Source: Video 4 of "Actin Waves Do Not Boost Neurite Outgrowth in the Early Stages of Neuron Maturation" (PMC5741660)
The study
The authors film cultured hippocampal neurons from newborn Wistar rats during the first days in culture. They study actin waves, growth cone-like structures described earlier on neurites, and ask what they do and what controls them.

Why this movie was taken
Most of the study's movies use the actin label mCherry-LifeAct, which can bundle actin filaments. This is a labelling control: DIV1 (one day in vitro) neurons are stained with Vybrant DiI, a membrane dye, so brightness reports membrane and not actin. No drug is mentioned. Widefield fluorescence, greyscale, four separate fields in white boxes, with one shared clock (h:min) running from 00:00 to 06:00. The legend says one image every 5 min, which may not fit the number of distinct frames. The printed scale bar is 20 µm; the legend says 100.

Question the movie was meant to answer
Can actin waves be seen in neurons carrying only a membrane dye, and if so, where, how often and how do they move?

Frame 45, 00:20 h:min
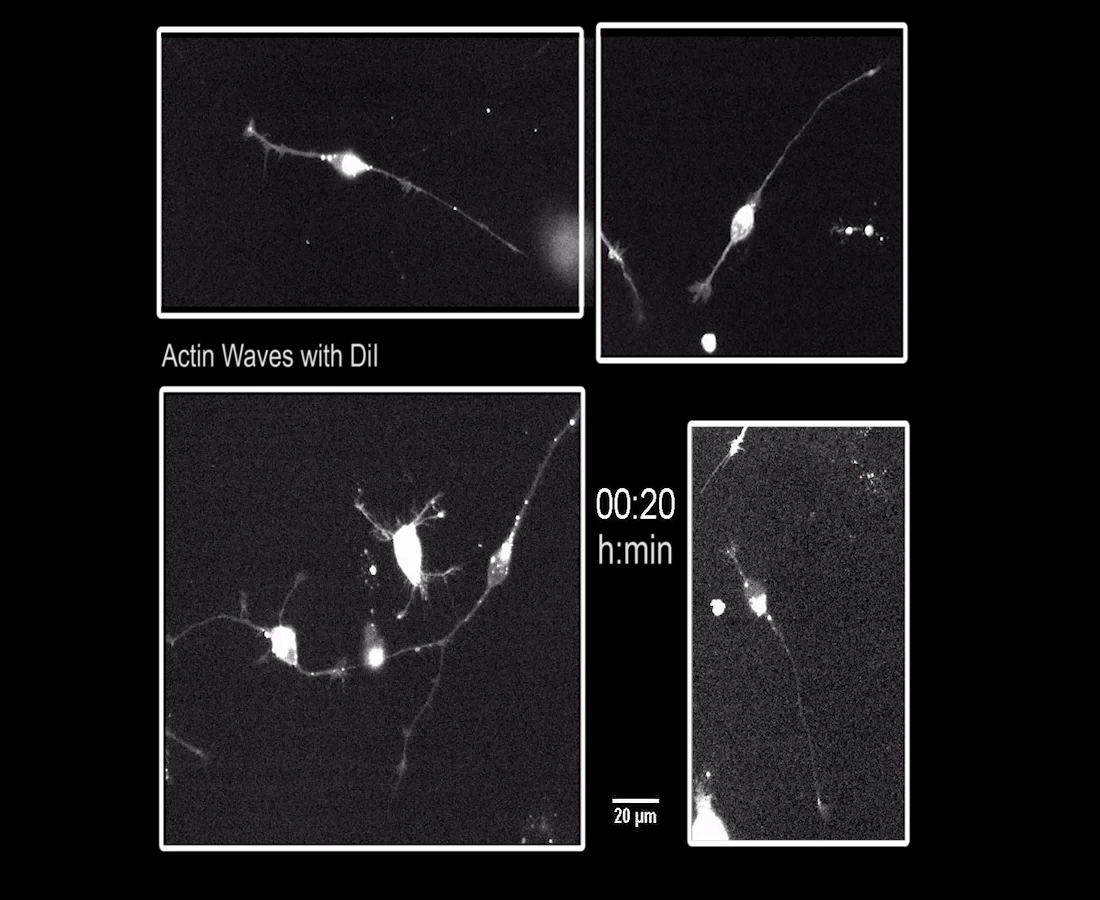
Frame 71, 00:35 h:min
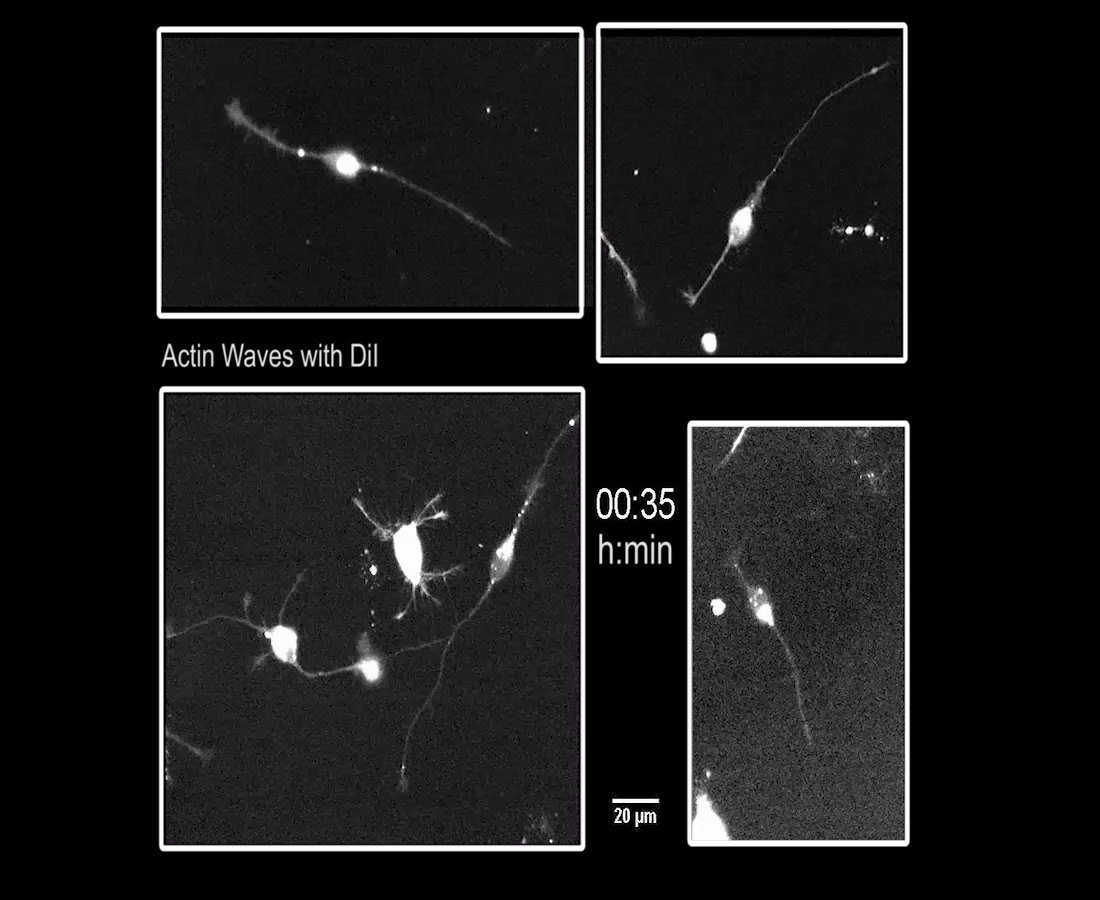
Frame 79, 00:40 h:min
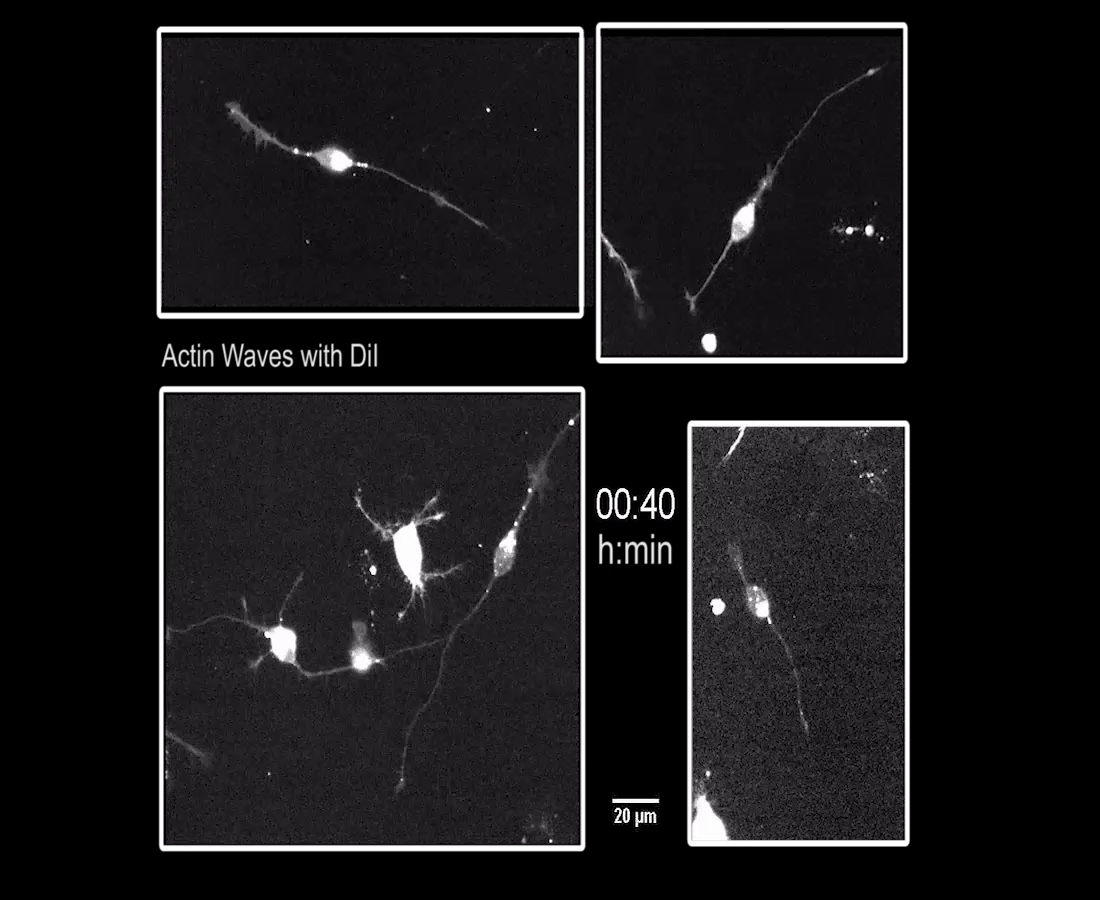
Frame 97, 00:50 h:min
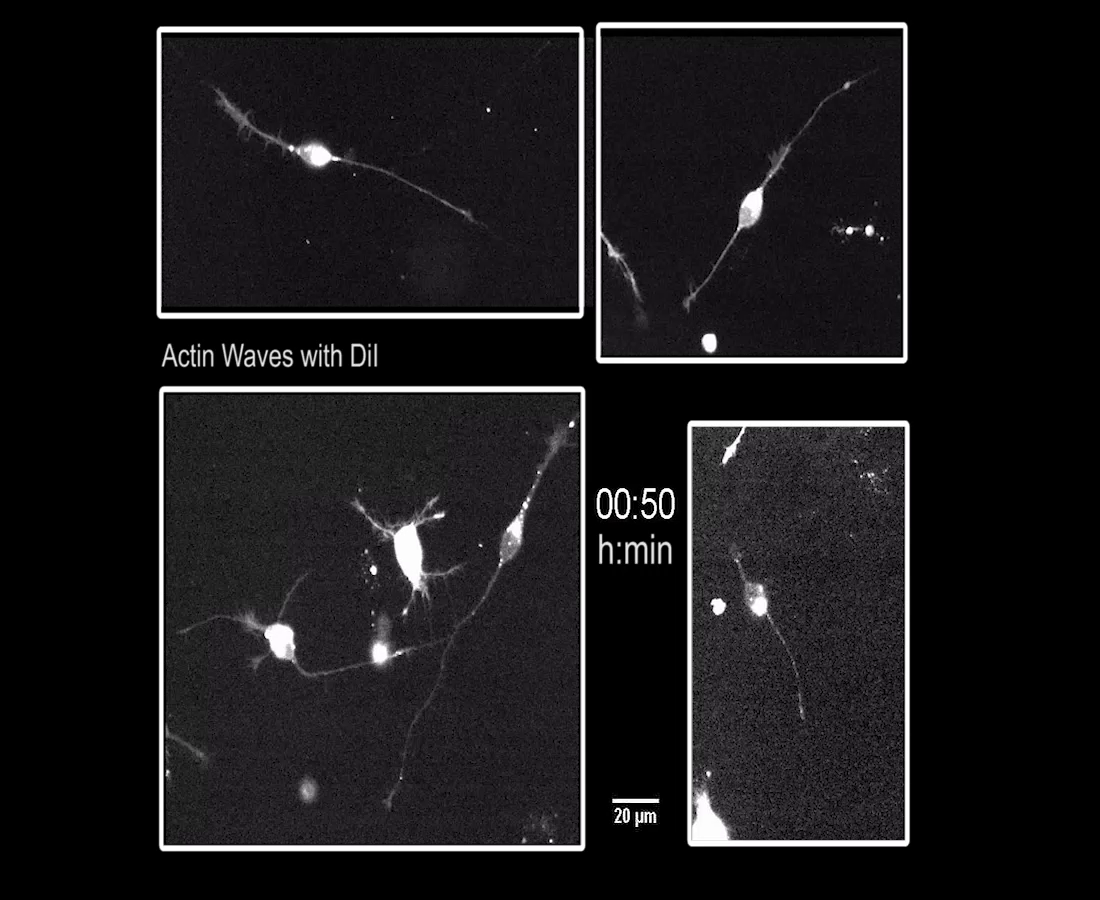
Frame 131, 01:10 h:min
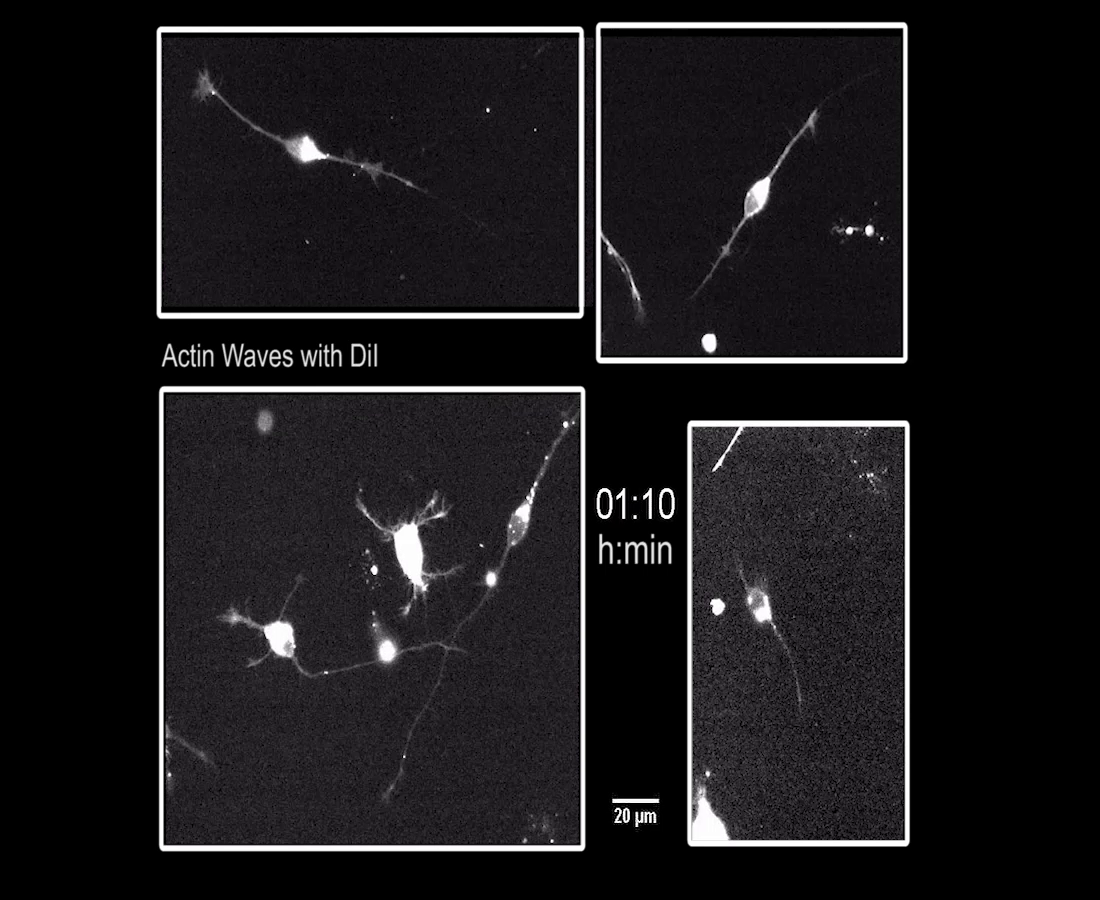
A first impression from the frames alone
A body that settled on a neurite moved slightly outward as one wave passed, then was drawn toward the soma as another wave came out. Seen: the body appears between 00:10 and 00:15. It shifts outward by roughly 10 µm between 00:40 and 01:15, while fringes emerge beyond it and run to the crossing. It then sits nearly still until about 01:55. When a fringe opens at the process base (01:55-02:10), the body moves roughly 30 µm toward the soma by 02:20, at about 1.3 µm/min, similar to wave speed but in the opposite direction. Established: objects attached to neuronal surfaces can be carried by rearward actin and membrane flow. Inference: the body may act as an accidental marker, reporting shaft shortening or rearward surface flow as a wave approaches. That would parallel the tips that withdraw toward waves.

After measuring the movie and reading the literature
Passing actin waves tug objects stuck on neurites
A bright body stuck on a nerve-cell process was drawn toward the cell body as each of two growth-cone-like waves approached and moved back outward after the first, and two small particles on one neuron in another movie of the same study also moved inward mostly in the minutes before waves reached them.

What could not be tested comes first: no movie here shows whether these objects sit on the surface, whether the membrane flows, or whether myosin is needed. The blebbistatin movie has no usable particle.

What is seen: a DiI-bright body lands on the left neuron's process at 00:15. As a first wave reached it, it moved inward from 38 to 31 µm from the cell body, a step the first reader missed. As fringes emerged beyond it, it moved outward to 42 µm by 01:10, then rested for 35 minutes. When a second fringe opened at the process base, the body moved toward it and covered about 38 µm in 25 minutes. So 2 of 2 waves drew it in, and 1 of 1 completed passages was followed by outward movement. Once it sat on the cell body, a later wave left it behind.

It is not drift: static debris barely moves and free debris goes elsewhere. Overall shaft shortening does not fit the second run, because a kink beyond the body stayed at 48 µm while the body crossed more than 20 µm. A filopodial tether is possible, since a small protrusion lies in the gap. The body could be a small live cell.

Video 3 supplies the repeat: two small particles on two processes of one neuron. All 10 of 10 detected approaches were inward. In the 10 minutes before crossing they moved -4.5 and -2.1 µm, beyond their own averages of -2.9 and -0.4 (p=0.008, 0.006), while 321 debris dots on the glass moved 0.1 µm. The evidence against a wider claim is also there. Only 2 of 10 crossings were followed by more than 0.5 µm outward, so regular reversal is not supported. An earlier window, 15-5 minutes before crossing, shows nothing, so the pull is short-range. The lower particle drifted outward late without paired waves, windows were chosen after viewing, and one cell provides all ten events.

The source paper plots growth cones retracting toward waves but tracks nothing on the shaft. A paper of the same year reports, as data not shown, that beads on such neurites always go to the cell body, and leaves the link to waves open. Retrograde carriage is known; what is left as new is its timing to single waves. Rearward surface flow at the wave, or direct grabbing by its front, would both explain it. Coated beads, a surface label, a photoconverted shaft mark, 10 s sampling and blebbistatin would decide.

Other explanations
1. Direct contact: the wave's leading filopodia or veil catch the object and pull it in. 22%. For: side protrusion toward the body; pull confined to the last minutes before crossing. Against: in the main movie motion begins across a gap of about 10 µm, but 5 min sampling could miss a filopodium.
2. Contraction shortens the shaft, dragging object and tip alike (the source paper's growth-cone pulling). 15%. For: same timing and direction. Against: kink at 48 µm fixed during the second run; not excluded for the first 8 µm pull, for Video 3 (no shaft landmark tracked), or if the kink is held by the glass and the shaft between stretches.
3. The body is a small motile cell. 11% for the main movie. For: its size, a swaying out-of-focus appendage, ends on the soma. Against: at rest for 35 min without a wave. In Video 3 the small dots could instead be spots inside the neurite; I did not establish that they lie on its surface.
4. Drift, medium flow, focus. 2%. Against: static debris moves about 2 px; free debris in the same box moves upward by tens of µm per 5 min; 321 glass dots in Video 3 stay put. Video 3 is out of focus for part of 45-90 min, which affects the lower track there.

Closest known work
Nearest: PMC5372798 (Tomba 2017), opened: poly-lysine beads on the neurite membrane of wave-producing hippocampal neurons were 'systematically transported in retrograde fashion to the soma (data not shown)'; it cites Dai and Sheetz 1995 (DRG neurons; known to me only through this passage) and leaves open how the flow relates to waves. Same: objects on such neurites travel to the soma. New here: inward movement timed to the last minutes before individual waves (1 body and 2 particles), and one clear return outward.
PMC5741660 (source), opened: tip retraction toward each wave; no object on the shaft.
PMC9635824, opened by keyword: microtubule array flows to the soma at about 0.5 µm/min; internal, no surface object or wave link in the passages returned.
PMC5299216, abstract only: beads on fibroblast lamellipodia carried rearward by actin polymerization.
PMC4805541, PMC13538037: listings only, not opened.

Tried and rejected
First path used wrong y coordinates, redrawn. The fringe-front detector was contaminated by the body's halo, so wave timing in the main movie rests on kymograph and images. Cross-correlation of the distal shaft was unstable; only the kink was usable. First automatic track of the lower particle in Video 3 jumped away; replaced by a waypoint-guided track with my own waypoints. The 118 min crossing of the upper particle pairs peaks only 1 min apart and is doubtful; removing it keeps the result. The robustness test used tracks resampled at 5 min. Small bright dots on the right neuron's upper neurite in the main field stay near the box edge in the 16 frames viewed although waves come by: objects that do not travel, possibly glued to glass. The triangular crop in a check was locked by the box border and ignored.

